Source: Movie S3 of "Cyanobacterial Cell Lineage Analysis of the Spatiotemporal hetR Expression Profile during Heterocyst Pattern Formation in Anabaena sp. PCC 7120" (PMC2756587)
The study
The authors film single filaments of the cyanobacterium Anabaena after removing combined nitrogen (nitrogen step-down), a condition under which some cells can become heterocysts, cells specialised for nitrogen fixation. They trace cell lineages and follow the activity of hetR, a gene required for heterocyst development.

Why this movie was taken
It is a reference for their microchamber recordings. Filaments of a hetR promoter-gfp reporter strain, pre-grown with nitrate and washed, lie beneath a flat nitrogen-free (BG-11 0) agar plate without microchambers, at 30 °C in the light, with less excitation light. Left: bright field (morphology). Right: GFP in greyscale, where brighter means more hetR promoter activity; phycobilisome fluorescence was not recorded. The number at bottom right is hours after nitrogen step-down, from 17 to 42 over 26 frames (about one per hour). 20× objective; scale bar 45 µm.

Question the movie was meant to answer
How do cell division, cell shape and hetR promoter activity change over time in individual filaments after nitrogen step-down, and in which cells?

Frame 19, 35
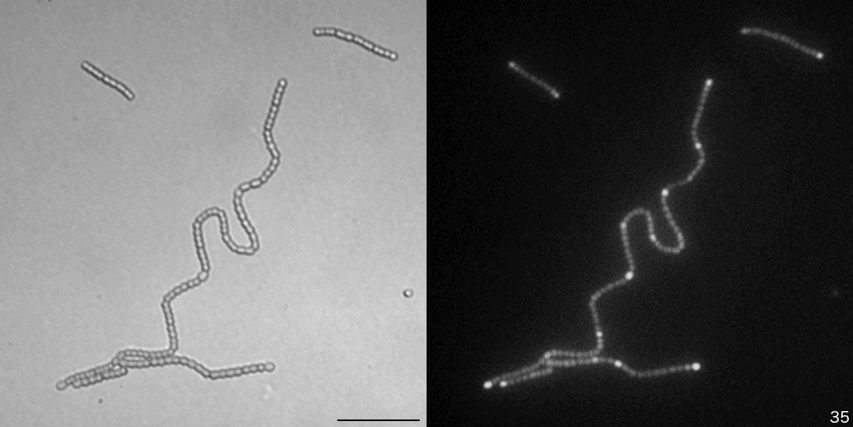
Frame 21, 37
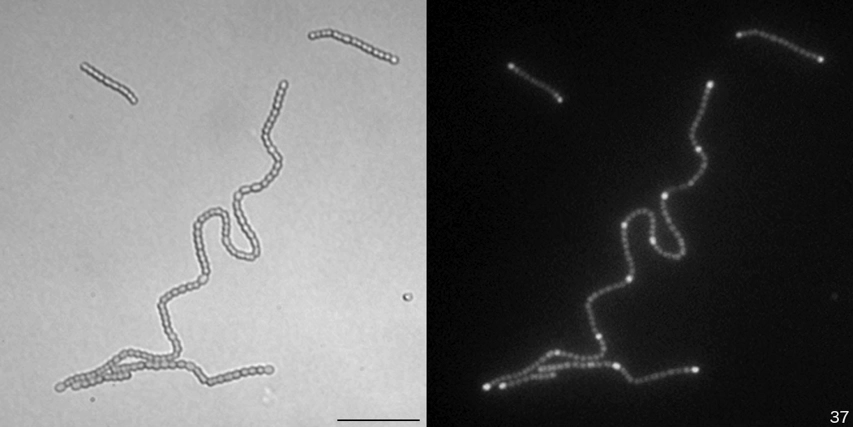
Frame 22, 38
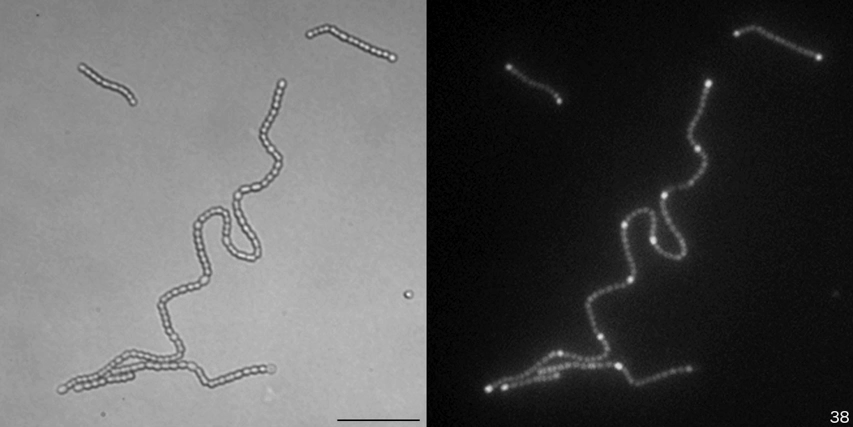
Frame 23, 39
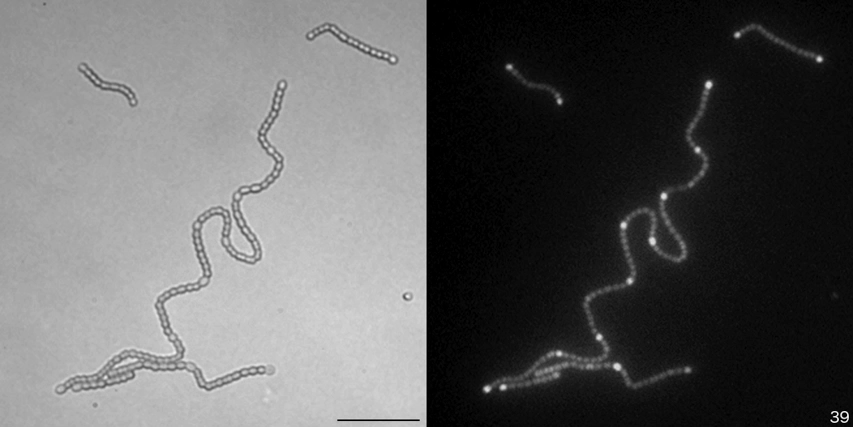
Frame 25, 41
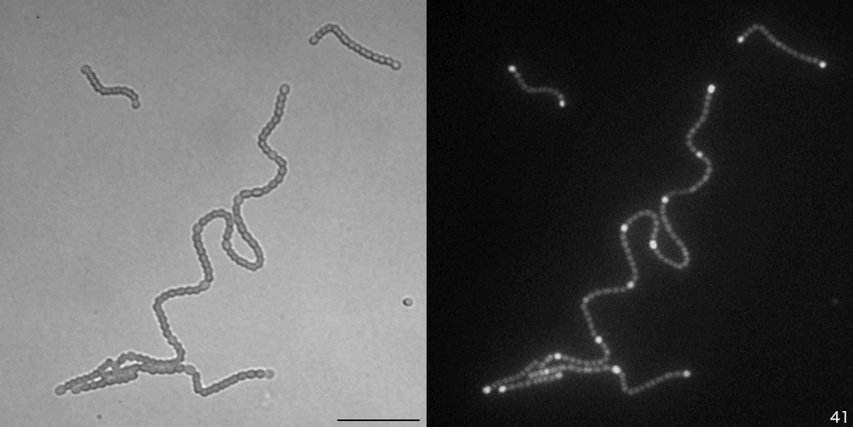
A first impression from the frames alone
Filament ends almost stop advancing around the time terminal cells become hetR-bright, and the interior then buckles. Seen: until about 35 h the small filaments lengthen nearly straight with their tips moving outward. From about 37 h their end-to-end distance barely changes, although earlier notes measured continued contour growth, and the chains bend into an S or a kink with no obstacle nearby. The long filament's upper and lower tips also nearly stop from about 34-35 h while its loops tighten. Growth is slowing by then, so simple pushing against friction should buckle the chains less, not more. Inference: terminal cells that widen or begin an envelope may become wedged or stuck between agar and support, pinning both ends so that vegetative growth between them has to buckle. The notes blamed pushing against agar and neighbouring chains, which does not explain the free filaments. Drying or stiffening agar is the main rival.

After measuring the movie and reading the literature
Many maturing heterocysts stop moving; chains bow between
In these movies of a cyanobacterial chain, cells turning into nitrogen-fixing heterocysts tend to stop moving over the surface, while the still-growing ordinary cells between them bow sideways.

What cannot be tested here comes first: there is no hetR mutant, nitrate-fed filament or adhesion probe, so cause and mechanism are open. Movie S4 also shows long chains folding from 0 to 21 h, before their heterocysts appear at 22 h. Buckling does not need heterocysts.

The observation itself is sound. Both free filaments (2 of 2) kept growing in contour, 70 to 78 and 99 to 109 px, while end-to-end distance hardly rose or fell. They had been nearly straight for about twenty hours. Drift cannot alter these distances.

The first reader looked at ends, but intercalary cells behave alike. In the last four hours 10 of 11 bright cells on three filaments moved 1 px or less, against 4 of 24 vegetative quarter-points. The overlay shows arcs bowing between still bright cells. Bright cells on unconnected filaments keep constant distance, so they are still relative to the substrate.

One drying event fits poorly. Five tips or tip pairs stop between about 30 and 38 h, and the field scale is constant. The authors' lineage gives heterocyst calls from about 29 to 40 h in this long filament, and its hetR plot rises over the same period. Brightness alone is not the switch, since two ends advanced for hours after becoming bright.

In liquid microchambers the tendency recurs but is partial. Without tracking cells, from frame 67 to 72 the filament stays in place at 13 of 29 bright cells against 17 of 150 vegetative points in S2, and 14 of 22 against 34 of 150 in S1; the contrast persists away from walls. It is weak or absent from frame 69 in S2, and a backward test with an over-inclusive bright set found nothing. Of 19 tracked S2 cells that became strongly bright by 68 h, 11 froze, within 3 h of that point; 8 did not.

So pinning at differentiating cells is seen as a tendency, nearly complete among the S3 cells counted and about half in S1 and S2. That it makes short free chains bend is inferred. Ordinary friction buckling, known above a critical length in gliding species, contributes and remains the main rival. Wedging, a sticky coat and loss of sliding are not separated.

The passages and figures of the source that I opened mention distortion but no pinning, and six searches found no equivalent.

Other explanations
1. Friction buckling past a critical length, without special cells: about 0.3 as sole cause, and surely a contributor. For: S4, and S3's long chain is wavy from 17 h. With dry friction the load does not depend on growth rate, so the first reader's argument that slowing growth should reduce buckling is not general. Against: the two free filaments bend within 1-2 h of each other at 70 and about 95 px (n=2, stiffness unknown); it does not predict that bright cells are the still points.
2. Bright cells are passive hinges or buckling nodes, about 0.15. Against: bright cells on unconnected filaments keep constant distance (113.4-114.1 px from 36 h, 149.9-150.3 from 38 h). Quarter-points lie where arcs bulge most, which inflates the contrast in a check.
3. Drying or stiffening agar, about 0.07. Against: arrests spread over 30-38 h, vegetative arcs still moving, constant field scale, repeat in liquid chambers. Late drying may contribute.
4. Chamber walls in S1/S2: contributes, but the effect remains more than 35 px from walls at most start frames.
5. Tracking or drift artefact: about 0.02 for S3 arrest. For S2 single-cell steps it is larger, because dim cells about one cell apart can be swapped; hence the tracking-free test.

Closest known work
PMC11178357 (opened at keyword passages), nearest: gliding Oscillatoria and Kamptonema self-buckle above a critical length set by stiffness and force. Same: chain buckling on a surface and a length threshold. Different: propulsion against an obstacle, other species, no cell-type-specific pinning. What is left as new: still points that coincide with differentiating cells in a growing Anabaena chain.
PMC2756587 (source, opened in part): filament distortion only.
PMC9326267 (stiffness of Oscillatoriales), PMC6692557 and PMC13555669 (heterocyst envelope glycolipid/polysaccharide): not opened; background for stiffness and a possible sticky coat.
Six searches, limited to titles and abstracts of open papers, returned no report of heterocysts freezing in place.

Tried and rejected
AGAINST OR NULL: from frame 69 in S2 bright 15/35 v vegetative 47/150, p=0.14, and away from walls 6/22 v 20/102, p=0.30; from frame 64 in S1 away from walls 0/4 v 0/72. Several start frames were tried; the strongest (67) is quoted above, the others have p 0.01-0.03 in S2 and 5e-6 to 0.01 in S1, uncorrected and with correlated points. Backward dwell test, frame 72: bright 14/76 v vegetative 33/126, p=0.91; its threshold admitted 76 peaks, more than the strongly bright cells, and newly bright cells that had no time to freeze, so it is a poor test, but it came out against. Its S1 arm (276 peaks) failed. A check had the same fault, with mixed results. S2 exceptions: the cell ending at [271,291] moves 3-9 px/h though above 235; [142,313] also moves; two cells ([377,162], [142,19]) were still before reaching level 200. S3 cell 15, bright earliest, crept until about 39 h. The lower filament's end was the brighter one from about 19 h but advanced until about 30 h; the top end was bright from 30 h but advanced until 36 h. First skeleton trace had spurs and was replaced; landmark-corrected tips carry rotation error.
REJECTED: that buckling needs heterocysts; that only ends are pinned; that reporter brightness alone arrests a cell.

